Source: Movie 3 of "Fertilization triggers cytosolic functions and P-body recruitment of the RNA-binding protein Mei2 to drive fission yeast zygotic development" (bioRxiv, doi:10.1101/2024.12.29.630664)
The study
The authors use live imaging and genetics in Schizosaccharomyces pombe to ask where in the cell Mei2 and its regulators act during sexual reproduction, when P- and M-gametes fuse into a zygote. Earlier work showed that the kinase Pat1 inhibits Mei2, that the zygote-specific protein Mei3 inhibits Pat1, and that the 14-3-3 protein Rad24 binds phosphorylated Mei2.

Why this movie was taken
To follow Mei2 localization during mating on nitrogen-free medium, about 25 °C. Row A: otherwise wild-type cells; row B: mei3Δ; both carry endogenous Mei2 with two nuclear localization signals flanking sfGFP (green). Columns in A and B: brightfield; NLS-mTagBFP2 (blue, nuclei); Mei2-NLS-sfGFP; mCherry (magenta), expressed from an M-cell promoter and shared between partners when they fuse. Row C: rad24Δ, brightfield and green only, with Mei2-sfGFP (left pair) or Mei2-NLS-sfGFP (right pair). Epifluorescence. Clocks run 00:00 to 18:20 h:min (A, B) and to 16:50 (C); 111 frames. Scale bars 2 µm.

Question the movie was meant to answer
How is Mei2 distributed within cells over sexual reproduction, and does this depend on Mei3 or Rad24?

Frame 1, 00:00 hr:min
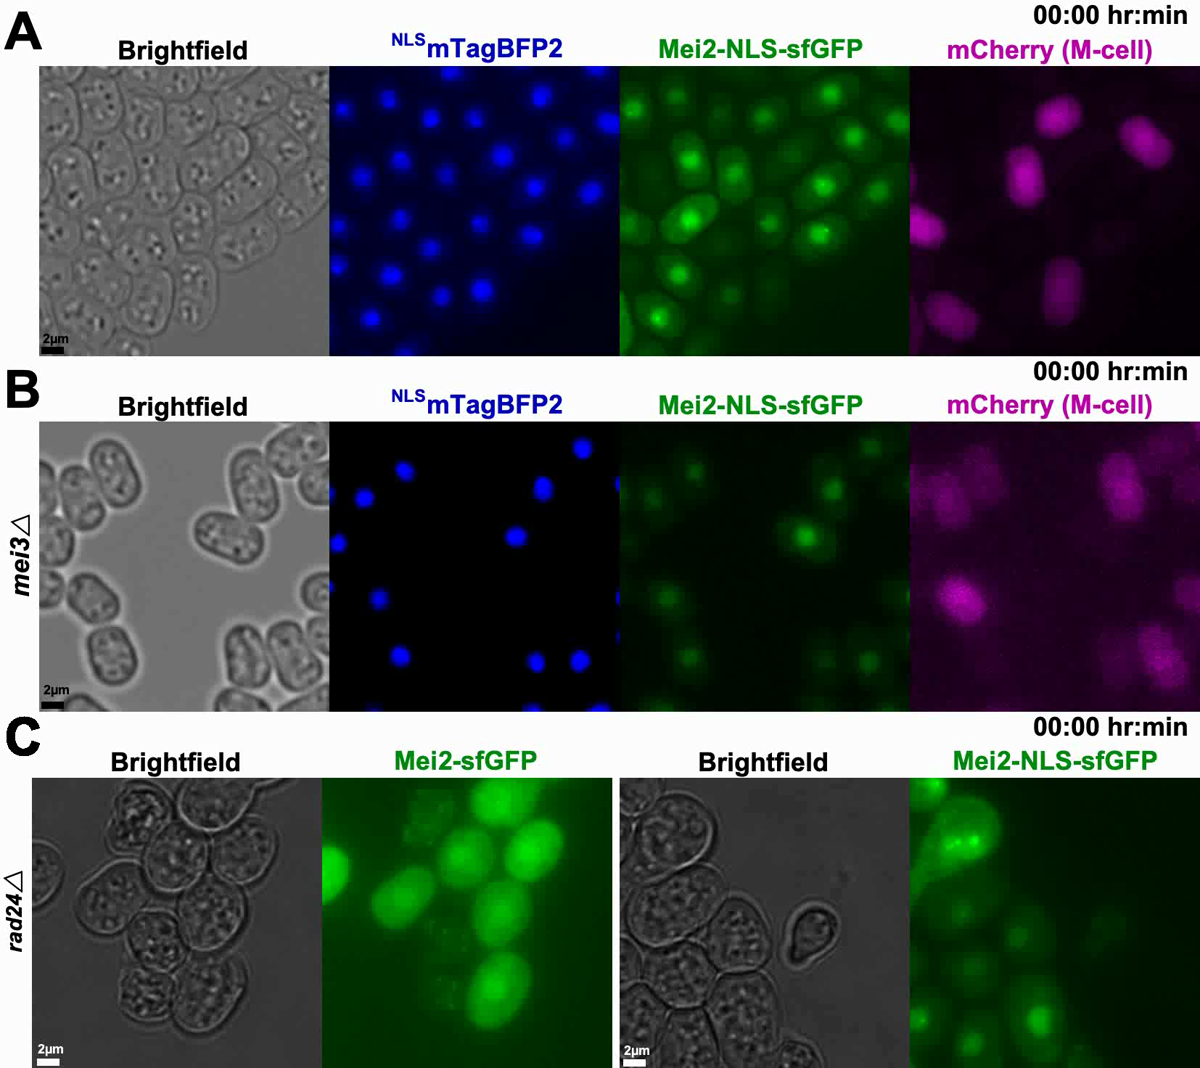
These are haploid fission yeast starved of nitrogen. In other work, this arrests cells in G1 and switches on Ste11, which drives mating genes and mei2. P- and M-cells then court by pheromone and fuse, and their combined mating-type information induces Mei3. Mei3 inhibits Pat1, freeing Mei2 to drive meiosis, classically from a nuclear dot on meiRNA at the sme2 locus. The added NLSs bias Mei2 toward the nucleus, so the movie can ask whether its finer distribution still depends on Mei3 and Rad24.

In rows A and B the cells are still mostly unfused gametes: they are short and rounded, with single NLS-mTagBFP2 nuclei, and mCherry fills only some of them, the M-cells. Mei2-NLS is already made before fusion and concentrates in nuclei over a weaker cytoplasmic pool, at levels that vary between cells. It is nuclear without Mei3 too, so import itself does not need Mei3. At least three unfused row A nuclei carry a small bright Mei2 spot, so such a spot does not wait for fertilization; nothing here shows what it is bound to.

In rad24Δ, Mei2-sfGFP fills the whole cell, whereas Mei2-NLS is enriched in nuclei. One large, pear-shaped cell has two adjacent bright Mei2-NLS spots; it may already be a zygote, but without mCherry I cannot confirm fusion.

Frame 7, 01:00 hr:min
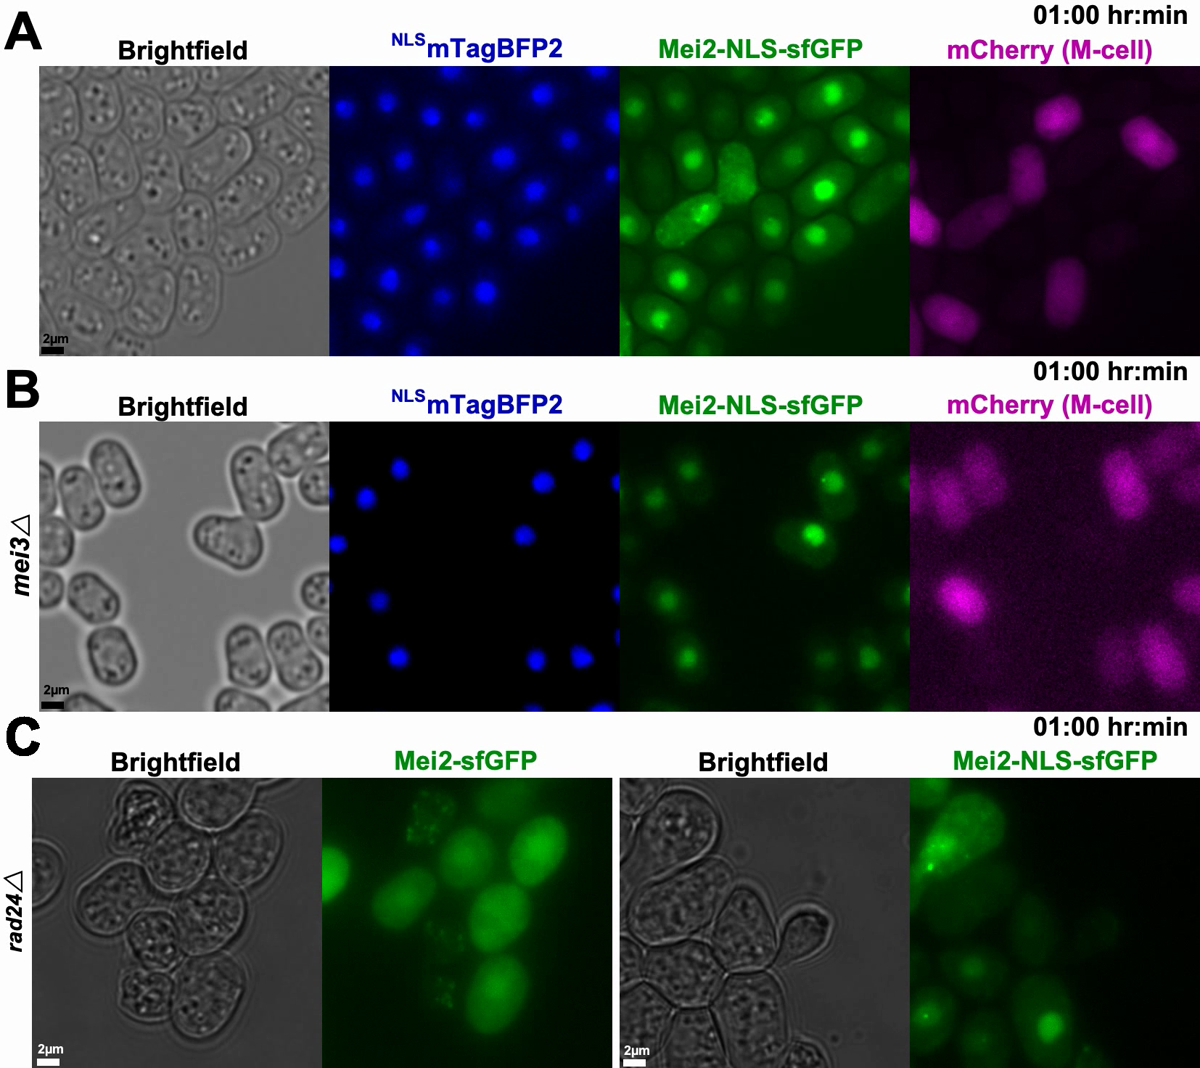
One wild-type pair has fused and its Mei2-NLS is leaving the nuclei. M-cell mCherry first enters the partner at about 00:40, dimming in the donor as the cytoplasms mix. By 00:50 to 01:00 Mei2 fills a finely grainy cytoplasm; the M-derived nucleus has lost most of its enrichment, while the P-derived one, now near the neck, keeps a dimmer patch with bright spots, so the exit is incomplete. Unfused neighbours stay nuclear, so the shift follows fusion rather than starvation. Probably a zygotic signal such as Mei3 inhibiting Pat1 triggers export or cytoplasmic retention strong enough to counteract the NLSs; leakage from fusing nuclei could contribute.

The mei3Δ cells have not fused, so they do not yet test this. One cell has grown toward its M-neighbour, probably under pheromone guidance. Both nuclei have gained Mei2, but unfused neighbours also brightened, so this is not specific to courtship.

In rad24Δ, a small cell has extended to touch its neighbour. The pear-shaped cell is probably already a zygote in meiotic prophase: its Mei2-rich patch, carrying the spots, moves from the broad end to the tapered end by 00:10, back by 00:50 and down again at 01:00, as a horsetail nucleus would, while Mei2 also fills its cytoplasm.

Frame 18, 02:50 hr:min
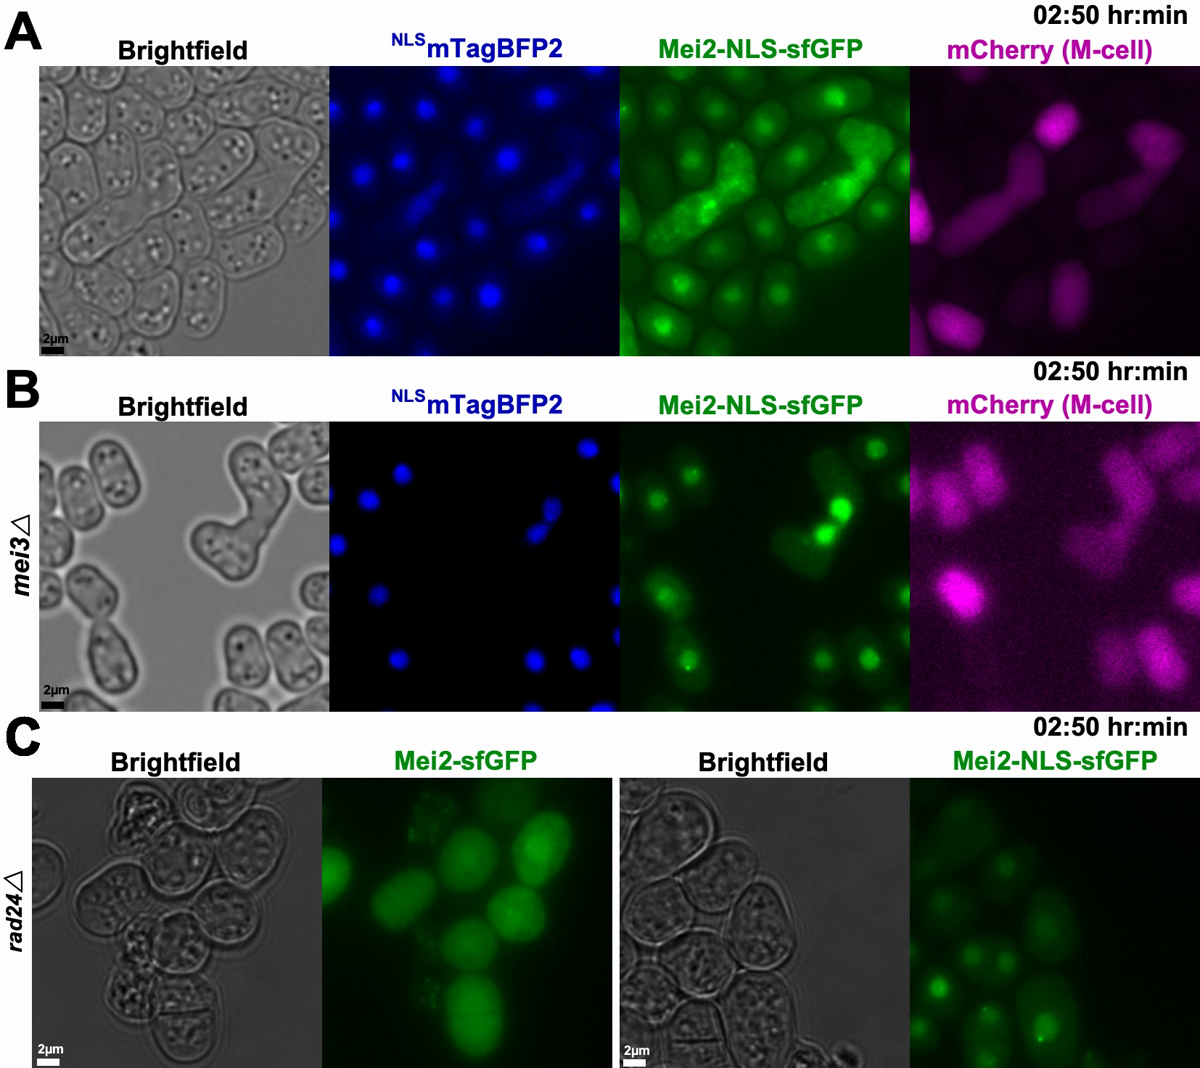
The mei3Δ cells now give a direct test: their zygote keeps Mei2 nuclear. M-cell mCherry enters the partner at about 02:10, yet at 02:30 both nuclei hold at least as much Mei2 as before fusion, and by 02:50 they have moved together at the neck, as if approaching karyogamy. A second wild-type pair fuses at about the same time, and within 20 minutes its Mei2 fills a grainy cytoplasm. Cytoplasmic mixing alone therefore does not release Mei2; Mei3 appears to be required, probably through Pat1 inhibition. The first wild-type zygote stays cytoplasmic but not purely so: a moderate excess of Mei2 and a bright spot follow its dim, elongated NLS-mTagBFP2 nucleus, which shifts along the cell between frames. Since NLS-mTagBFP2 dims too, some general nuclear loss remains possible.

In rad24Δ, septa form and several cells divide; nitrogen-starved fission yeast often complete divisions before arrest. The pear-shaped zygote moves on: its foci string out along the cell at 02:00 and sit at opposite ends by 02:30, probably after a first meiotic division, and then its Mei2 falls steeply by 02:50. Rad24 is thus not needed to start clearing Mei2. The small cell I described as extending toward a neighbour had gone by 01:20, so that contact was not stable mating.

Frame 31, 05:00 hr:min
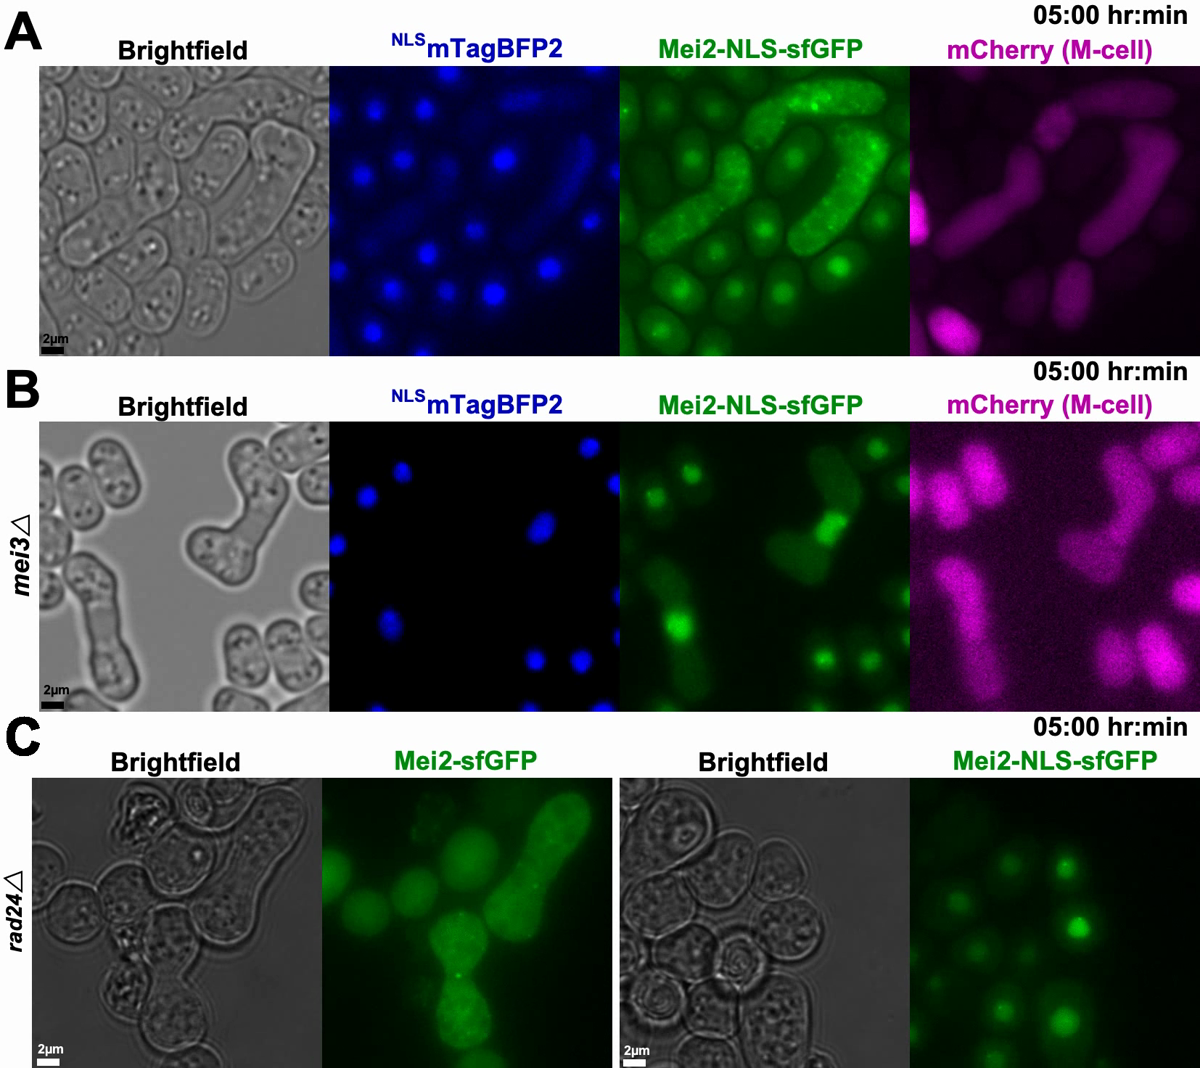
Karyogamy does not release Mei2. In the first mei3Δ zygote the paired nuclei merge by about 03:00 to 03:10, and Mei2 stays in the single nucleus at the neck. A second mei3Δ pair repeats this: M-cell mCherry crosses at about 03:30 as both nuclei gain Mei2, and by 04:00 one elongated nucleus holds it, later rounding up. This argues against my earlier idea that fusing nuclei leak Mei2.

A third wild-type pair mixes mCherry by 04:10 and spreads Mei2 through its cytoplasm over the next 20 to 30 minutes. Release is partial: in the second zygote Mei2 is about twice as concentrated along the elongated nucleus as around it at 03:20 to 03:40. These streak-like nuclei shift along the cell, consistent with horsetail movement, the meiotic prophase sweeping known from other work (about 2 h; PMC4359684). The first zygote's nucleus then rounds up around 04:00 to 04:20, and by 05:00 its NLS-mTagBFP2 marks both lobes, probably after the first meiotic division.

In rad24Δ, one Mei2-sfGFP pair takes zygote shape by about 03:50 and another by 05:00, with diffuse Mei2 and small foci. A Mei2-NLS cell instead divides into two daughters with bright nuclei. The pear-shaped zygote, now nearly free of Mei2, develops rounded, walled bodies by 05:00, probably spores, so Rad24 is not essential for this sequence.

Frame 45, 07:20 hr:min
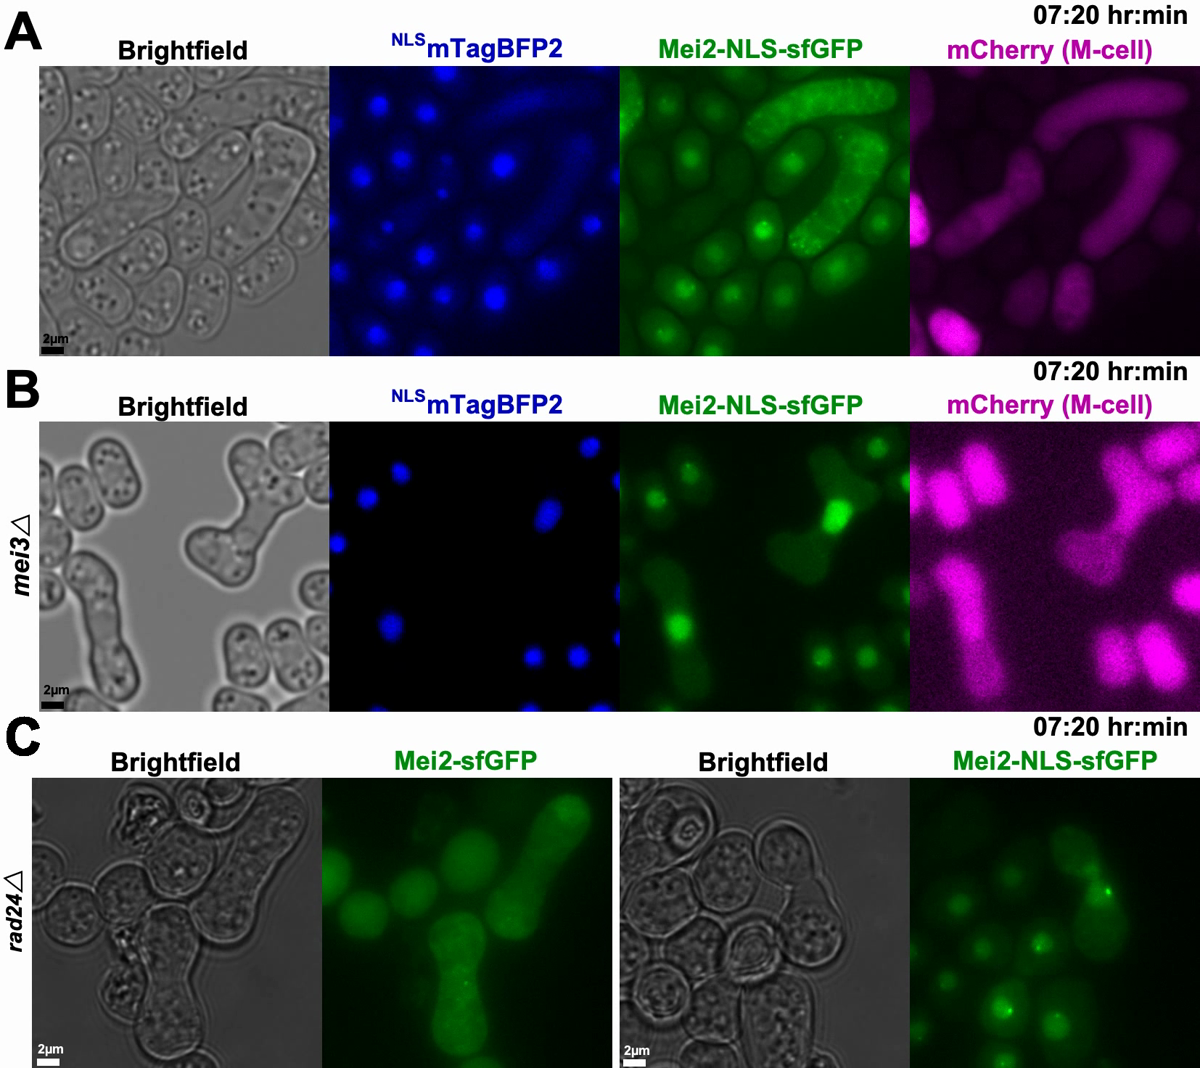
The most advanced wild-type zygote is completing meiosis. Its NLS-mTagBFP2 spreads and then collects into several small nuclei at about 05:50, while its grainy Mei2 fades almost to background by 06:10. Mei2 is probably degraded once its meiotic work is done; a rounded, spore-like outline is only beginning to show at one end. In the second zygote the nucleus is compact from about 06:00 to 07:00 and again richer in Mei2 than the cytoplasm. By 07:20 NLS-mTagBFP2 and clusters of Mei2 foci sit at opposite ends of the cell, so the first meiotic division has probably happened while Mei2 is still present.

Both mei3Δ zygotes keep one Mei2-rich nucleus and make no small ones, consistent with failed meiotic entry. Both nuclei show a small Mei2 spot at times, without dividing. One zygote also grows a new projection from its side toward a neighbour, suggesting it still courts partners. In other work, mei3Δ zygotes arrest in G1, can grow mating projections, and occasionally refertilize (PMC7815208); no second fusion is proven here.

In rad24Δ, the two Mei2-NLS daughters appear to mate with each other. By 07:00 Mei2 fills both halves, and two spot-bearing nuclear patches meet at the junction and become one by 07:20. Rad24 therefore seems dispensable for release, although without mCherry fusion is inferred. The Mei2-sfGFP zygotes lose most of their foci as one neck widens.

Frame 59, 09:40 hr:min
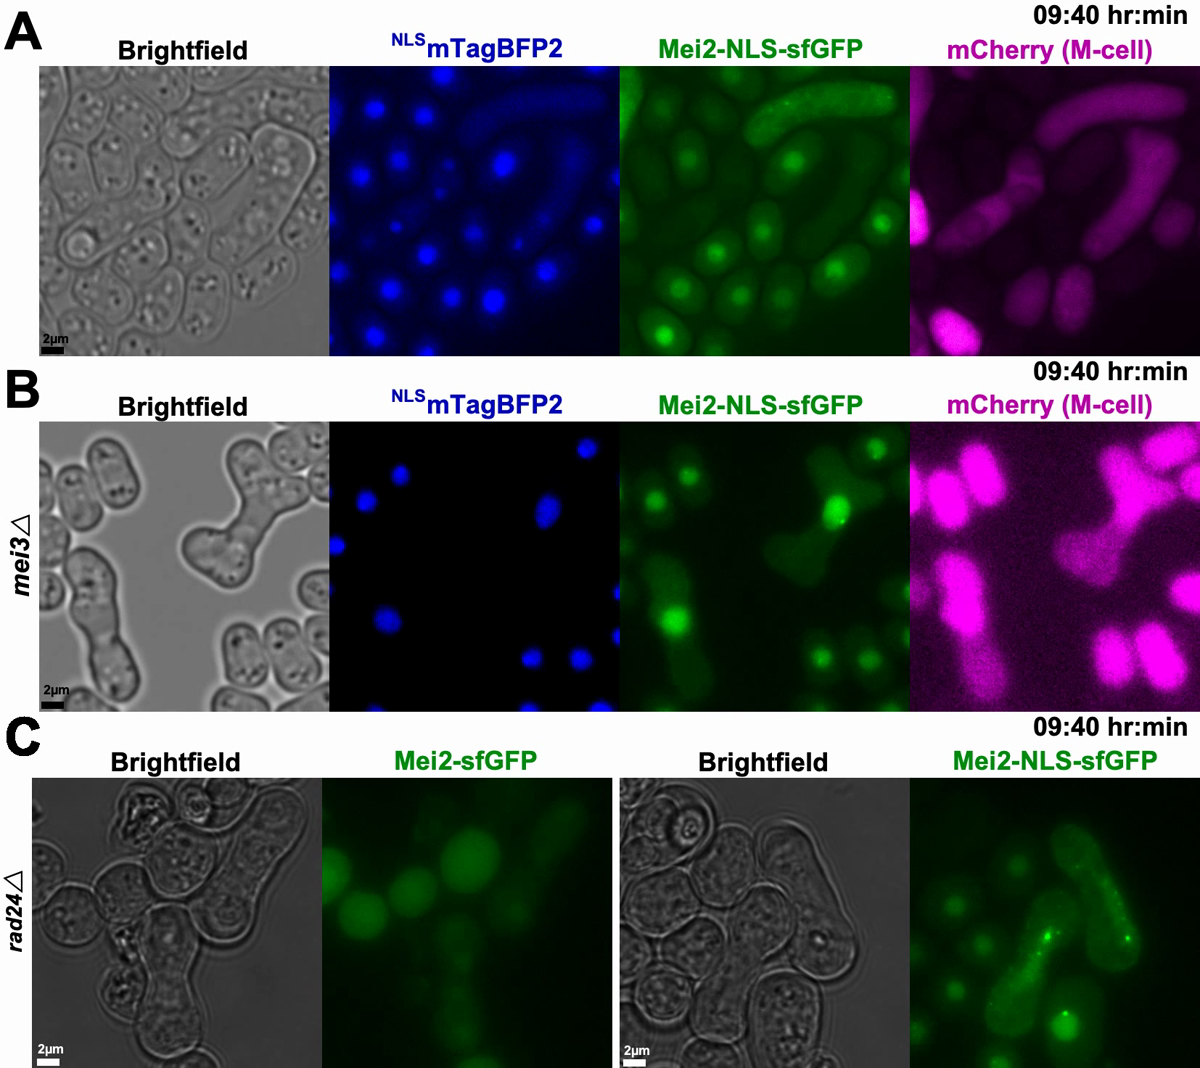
Wild-type zygotes clear Mei2 abruptly around the second meiotic division. In the second zygote, NLS-mTagBFP2 spreads through the cell at 07:50 to 08:20, Mei2 drops to near background mostly between 08:10 and 08:40, and small nuclei appear from about 08:30. The spreading fits the transient loss of the nuclear barrier known at anaphase II, which also frees a nuclear proteasome subunit into the cytosol (PMC7712896); that this helps destroy Mei2 is my guess. Its mCherry and its neighbours' nuclear Mei2 persist, favouring regulated degradation over bleaching. The third zygote still holds Mei2: its compact, Mei2-enriched nucleus divides at 08:40 to 08:50, and Mei2 foci travel with both daughters. In the first, mCherry divides into compartments, probably as spores form.

The mei3Δ zygotes do neither: each keeps one Mei2-rich nucleus, and the second now bulges beside its nucleus. Their mCherry rises more in one part than in the distal lobe, with a step beside the nucleus, which nearly fills the neck and may slow exchange. M-promoter expression thus probably continues, as in unfused M-cells.

Without Rad24, both Mei2-sfGFP zygotes fade by 09:20, so clearance can proceed. A second Mei2-NLS pair takes zygote shape by 08:10, with Mei2 in a streak and foci that shift along the cell, perhaps a horsetail nucleus. Wild-type zygotes also keep some Mei2 on their nuclei, so this is not clearly a defect.

